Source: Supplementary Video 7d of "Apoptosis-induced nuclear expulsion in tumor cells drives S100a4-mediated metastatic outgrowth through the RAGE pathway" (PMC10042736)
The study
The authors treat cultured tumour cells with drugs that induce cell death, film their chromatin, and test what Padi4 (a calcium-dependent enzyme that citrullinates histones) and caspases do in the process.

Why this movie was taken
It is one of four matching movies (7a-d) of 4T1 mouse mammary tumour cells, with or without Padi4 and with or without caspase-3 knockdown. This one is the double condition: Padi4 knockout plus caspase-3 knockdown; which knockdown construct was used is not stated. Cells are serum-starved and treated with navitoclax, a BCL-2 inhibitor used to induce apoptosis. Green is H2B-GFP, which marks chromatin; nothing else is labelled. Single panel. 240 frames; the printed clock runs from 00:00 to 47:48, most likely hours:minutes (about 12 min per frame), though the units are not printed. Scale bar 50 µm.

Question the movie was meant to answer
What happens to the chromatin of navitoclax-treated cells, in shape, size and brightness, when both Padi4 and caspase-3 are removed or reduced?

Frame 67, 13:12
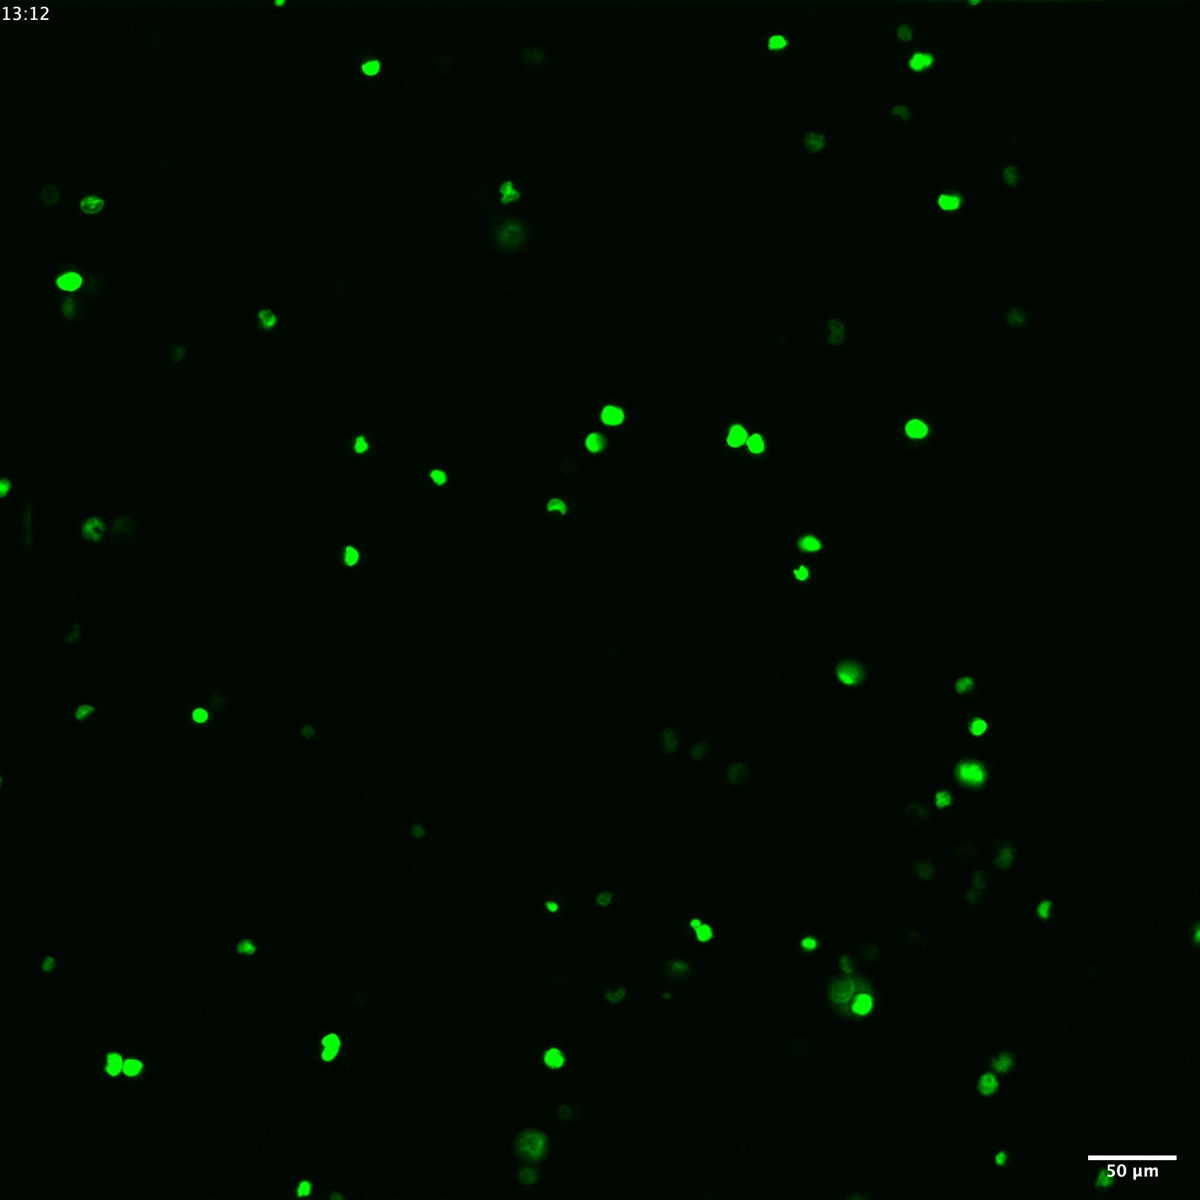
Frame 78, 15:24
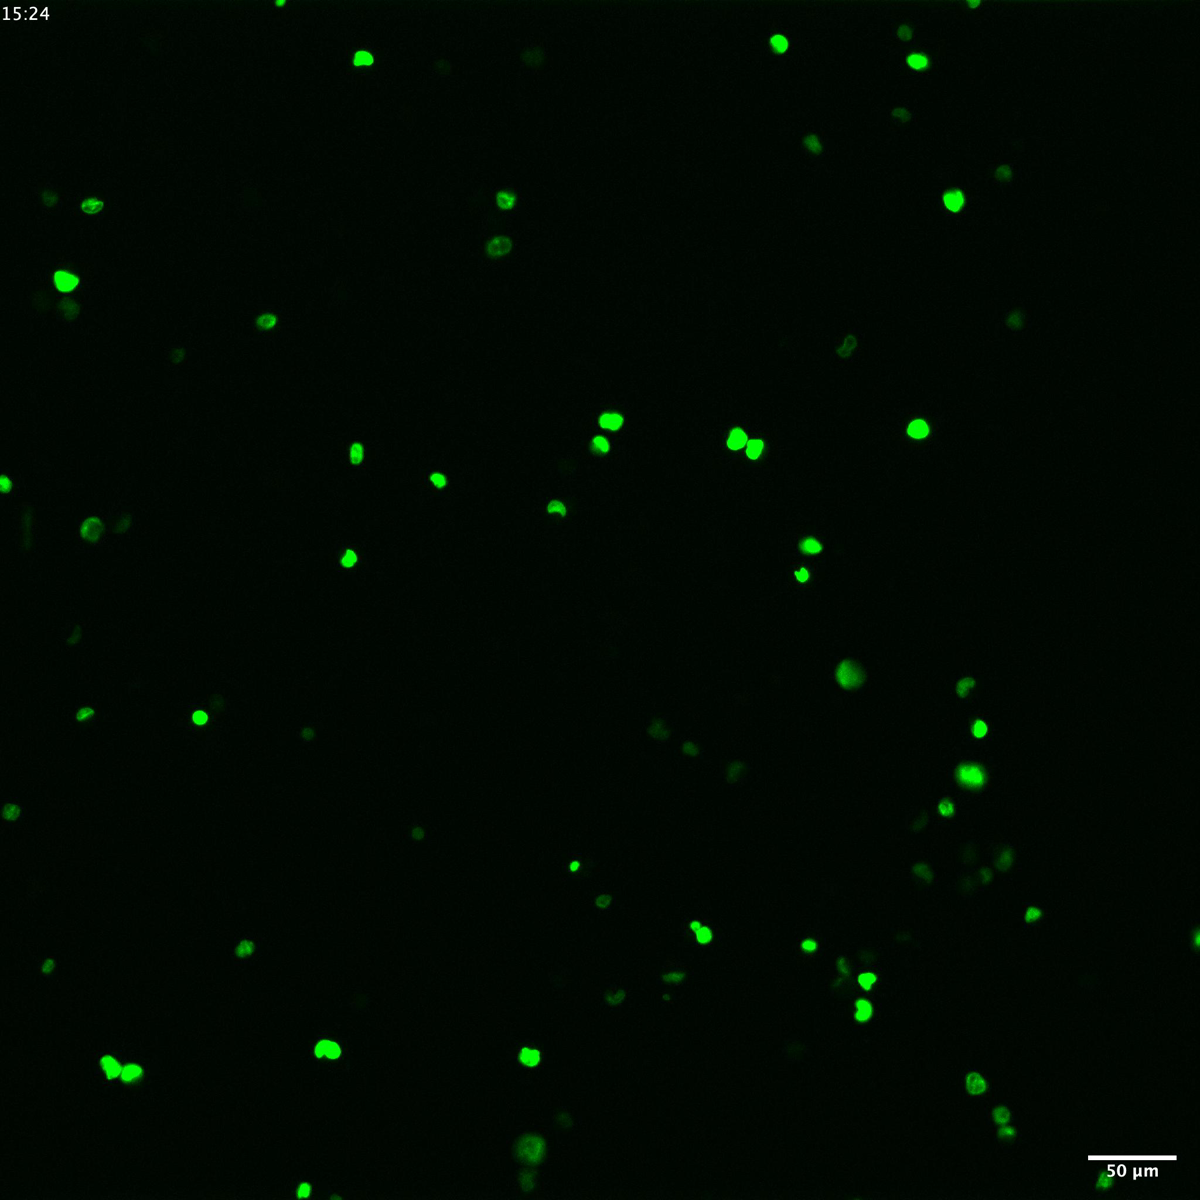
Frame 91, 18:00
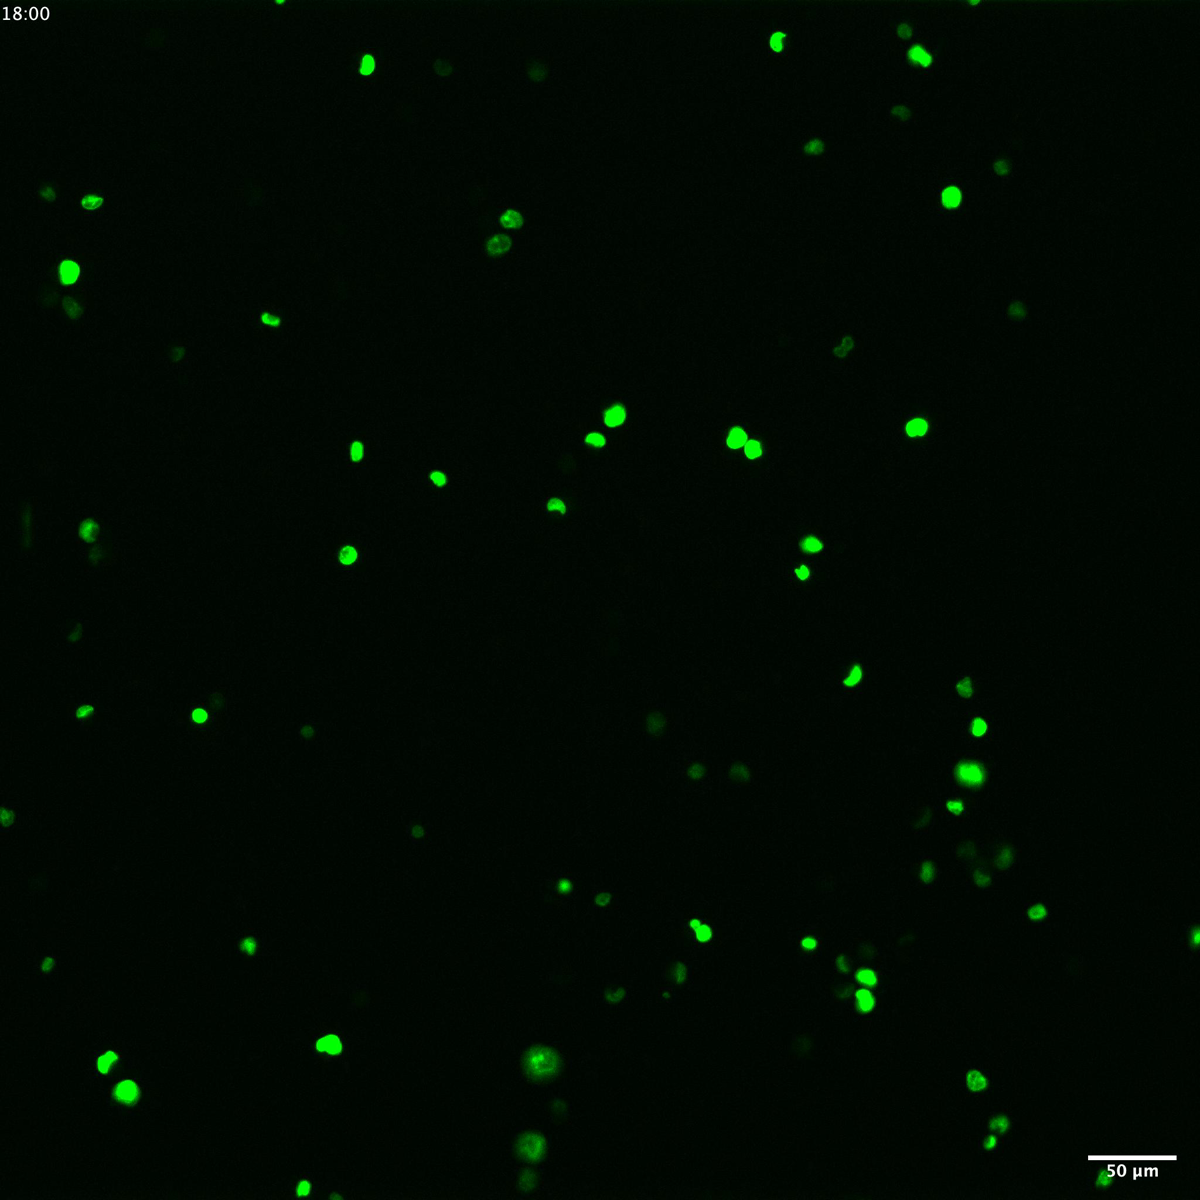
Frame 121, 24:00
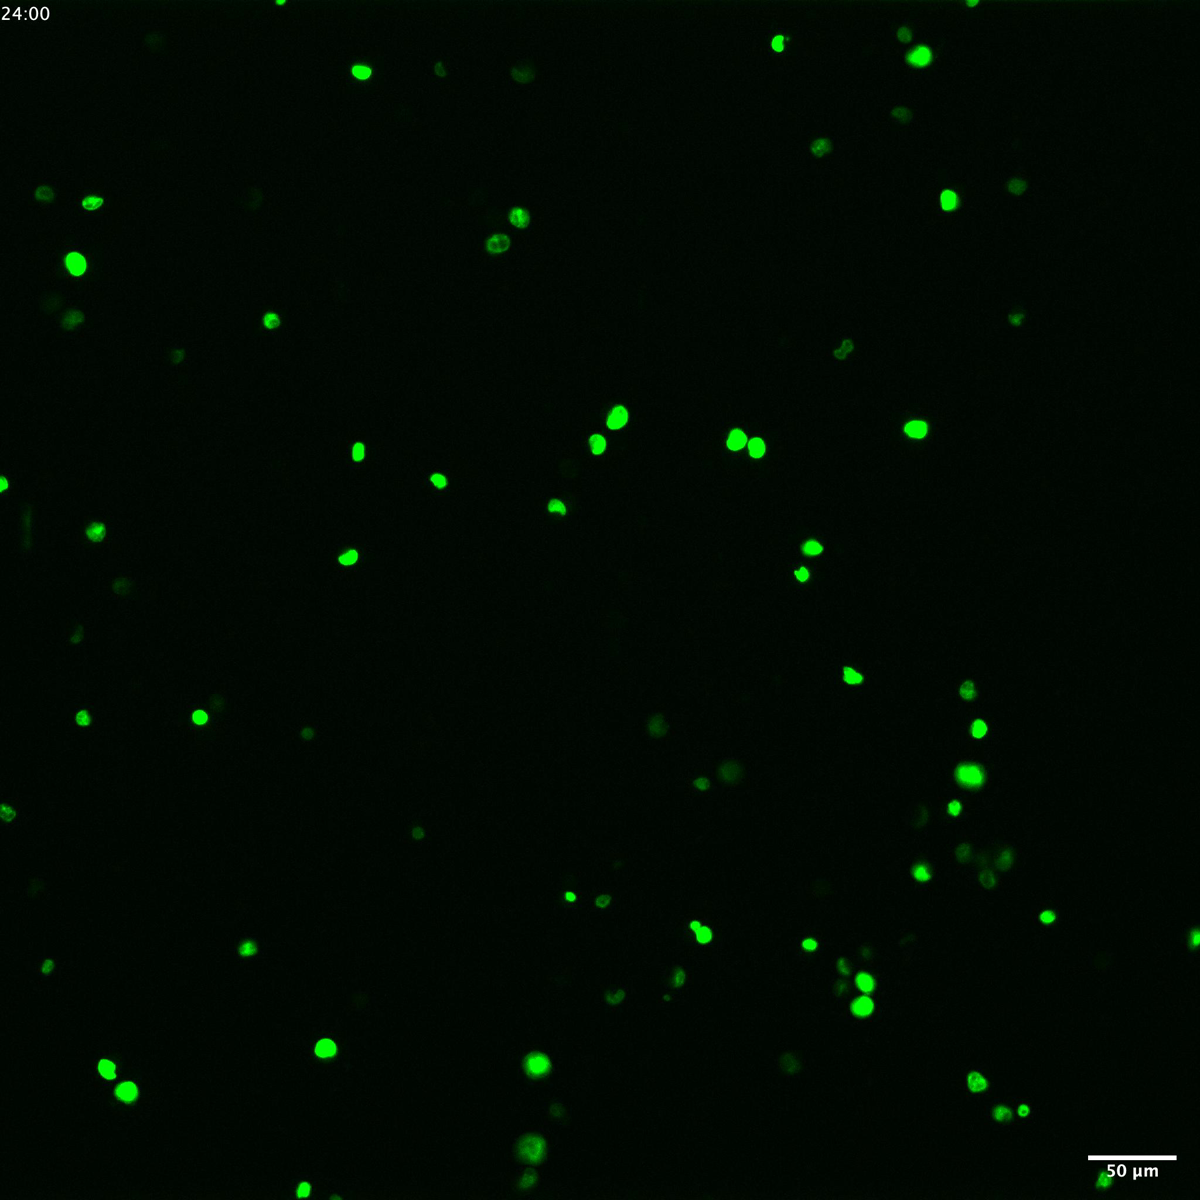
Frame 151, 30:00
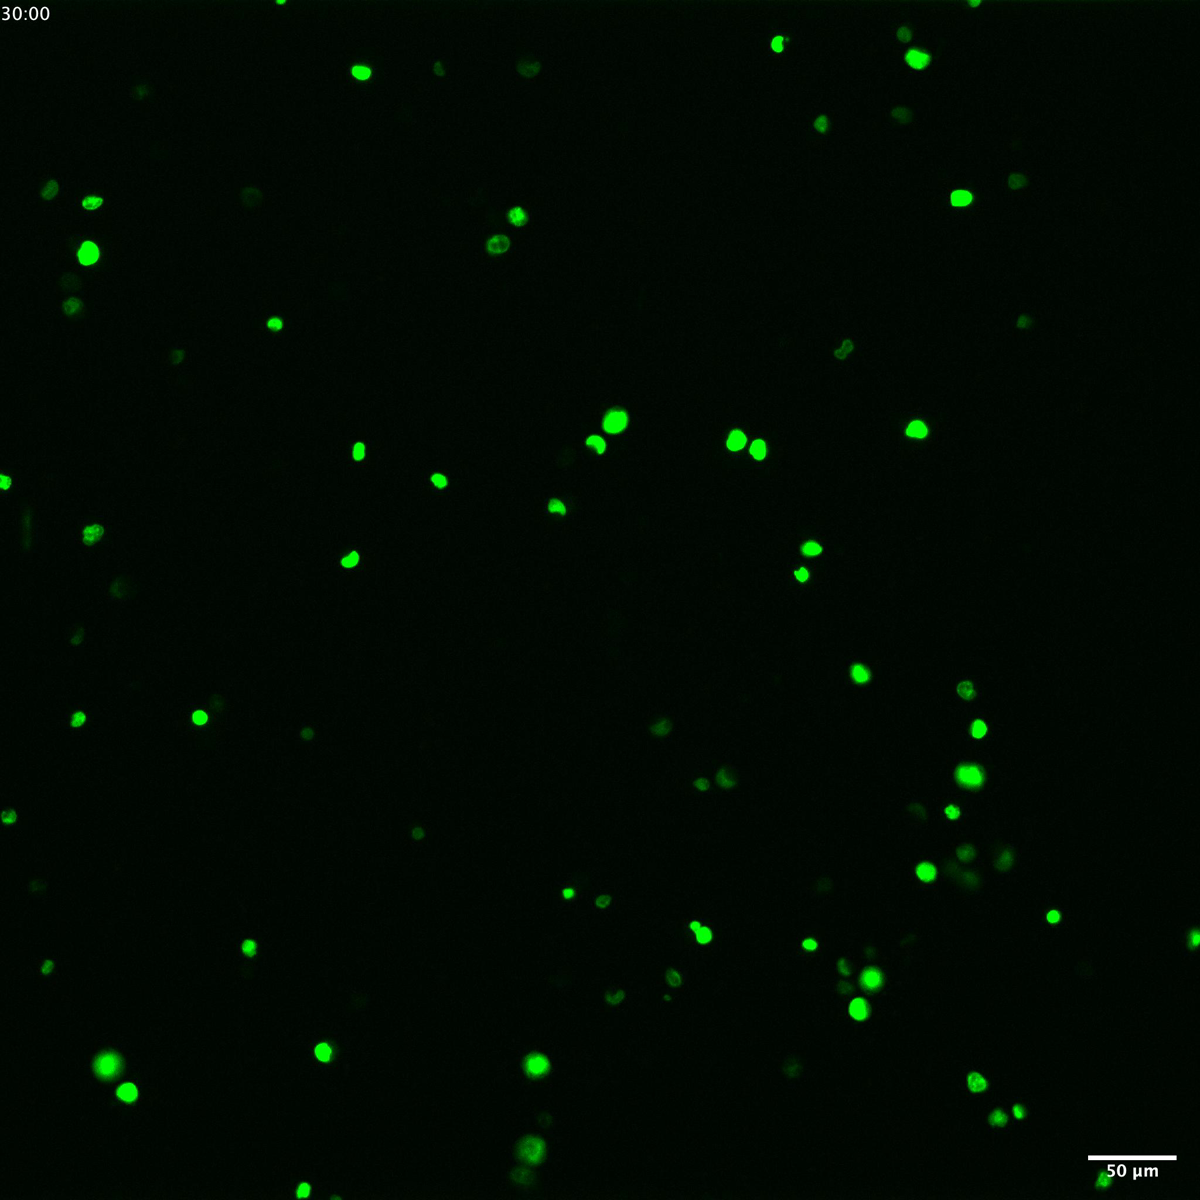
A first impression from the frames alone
Abrupt chromatin opening is followed by partial re-compaction into a smooth core with a halo. Seen: within one 12-minute step a mobile compact nucleus of about 12 µm becomes a rimmed, speckled body of about 20–22 µm; by 19:00 it is a smooth bright core in a halo, about 16 µm wide at 24:00, and it no longer moves. Inference: chromatin opens and then partly collapses, so expansion here is not a one-way release. Possible causes are lamina or membrane rupture with water and ion entry, then loss of osmotic support, or proteolysis. With Padi4 knocked out, its histone citrullination should be absent, so another route can probably open a nucleus. Focus could contribute to the later halo, less easily to the sharp specks and rim.

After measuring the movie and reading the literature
Dying nuclei balloon suddenly, then slowly shrink again
In a film of drug-treated tumour cells lacking the enzyme Padi4 and depleted of caspase-3, three compact nuclei suddenly swelled within 12 minutes, moved far less afterwards and shrank again over hours; one similar case in cells that still have Padi4 suggests this is a general feature of dying cells rather than an effect of losing Padi4.

What cannot be tested comes first: this movie has one label in one plane, so death, membrane rupture, envelope rupture and citrullination are all unmeasured, and any cause is inference.

The observation is real. A compact, wandering nucleus of about 13 µm becomes, in one 12-minute step, a dimmer body of 19.6 µm with a rim and bright specks. It peaks at about 20.8 µm in the next frame, then shrinks to about 17 µm in 3 h and 15.6 µm in 20 h while its centre brightens into a smooth core. Its frame-to-frame movement falls from 1.29 to 0.29 µm. Across the same step 63 other objects keep their size (median area ratio 0.99), so no global focus or display change explains it.

The same course occurs in 3 of 5 confirmed expansions in this movie. The clearest, at frame 122, goes from 13.2 to 18.8 and back to 12.5 µm with a sharp edge throughout, which defocus cannot explain. Against the reading, the target and the frame-138 nucleus (12.9 to 21.2 to 16.7 µm) have soft edges afterwards, so their halos are partly out-of-focus light, and neither regains its starting size. A fourth nucleus is a weak case and the lower neighbour stays open.

The sibling movies limit the interpretation. With Padi4 present and caspase-3 reduced (7b), 1 of 2 opened nuclei re-closes, from 18.9 to 14.9 µm. In the wild type (7a), 1 of 6 re-closes, after fragmentation and slower swelling; the others stay open or dim. In Padi4 knockout alone (7c), none of 4 candidates does. So the sequence does not require loss of Padi4, and the numbers are too small to assign a role to caspase-3.

The simplest reading is lytic death: a barrier fails, the nucleus takes up water and ions, movement largely stops, and the chromatin slowly condenses. Proteolysis or another PAD remain possible.

The paper partly contains this. Fig. 1f and Extended Data Fig. 2a plot expansion followed by partial decline in wild-type cells, and the text gives a 15-20% 'false-positive' rate for knockouts. These nuclei raise the possibility that some knockout positives are real, transient swellings, but the authors' algorithm was not run on them. Passive chromatin swelling is known in neutrophils. What is left is a well-resolved, small new case of a known kind, useful as a caution that a sudden gain in chromatin area does not by itself identify Padi4-dependent expulsion.

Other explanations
(1) Focus or height change alone. For: low edge gradient after the event in 2 of 3 nuclei. Against: rim and specks resolved at frames 89-90, 63 unchanged neighbours, frame-122 nucleus sharp while it opens and closes. About 8% as the whole explanation; some contribution to the target's halo is very likely. (2) Nuclear expulsion by residual Padi4 or another PAD. For: not measured here. Against: expulsion in 7a mostly follows fragmentation and stays open (5 of 6). About 12%. (3) Proteolytic opening (calpain, cathepsin) then collapse: no test possible; about 10%. (4) Flattening of a living cell or mitosis. Against: movement drops and stays low, no division follows. About 3%. (5) Bleaching or threshold drift causing the shrinkage. Against: mean brightness within the outline rises as the outline shrinks. About 2%.

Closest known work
Nearest opened: PMC10042736 (source; passages and four figures). Same: rapid chromatin expansion with a plotted partial decline. Differs: WT cells, and KO expansions are treated as false positives. Next: PMC6138659 (opened at passages): neutrophil chromatin expands within minutes by passive swelling after a point of no return and is then released. Same: abrupt swelling. Differs: neutrophils; the passages read describe rupture and release, not re-compaction, and name PAD4 or NE as decondensing enzymes. PMC9564198 (two passages seen): ABT-263 (navitoclax) in a study of caspase-9-independent death; those passages say nothing about nuclear shape. Search openings only, not opened: PMC6046457 (Candida-induced NETosis independent of PAD4), PMC5216131 (caspase-3-cleaved DFNA5 drives secondary necrosis, which depends on the caspase reduced here), PMC4629133 (nuclear and cellular swelling as a mark of necrosis). Left as new: single-nucleus time courses, three in this movie, of one-step swelling then hours of shrinkage without Padi4. I did not find this in four literature queries, which is a weak search.

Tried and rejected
First segmentation scripts returned nothing and one ran out of memory; rewritten in a check. The first measurement box caught the lower neighbour; redone in a check. A check was aimed at the wrong position. The detector gave 24, 13, 18 and 11 candidates in main, 7a, 7b and 7c; many were merging or rotating cells (main frames 28, 111, 118; 7b frames 30, 84, rejected by eye), and not every candidate was viewed, so counts are not event rates. The pre-event part of the frame-51 trace in a check followed a faint neighbour and is not used. Integrated signal was rejected as a mass test because of clipping. A caspase-3 effect on re-closing was considered and dropped for small numbers. The last frame of 7c is bright and blank and its first looks like a late one; 8a is a brightfield overlay.

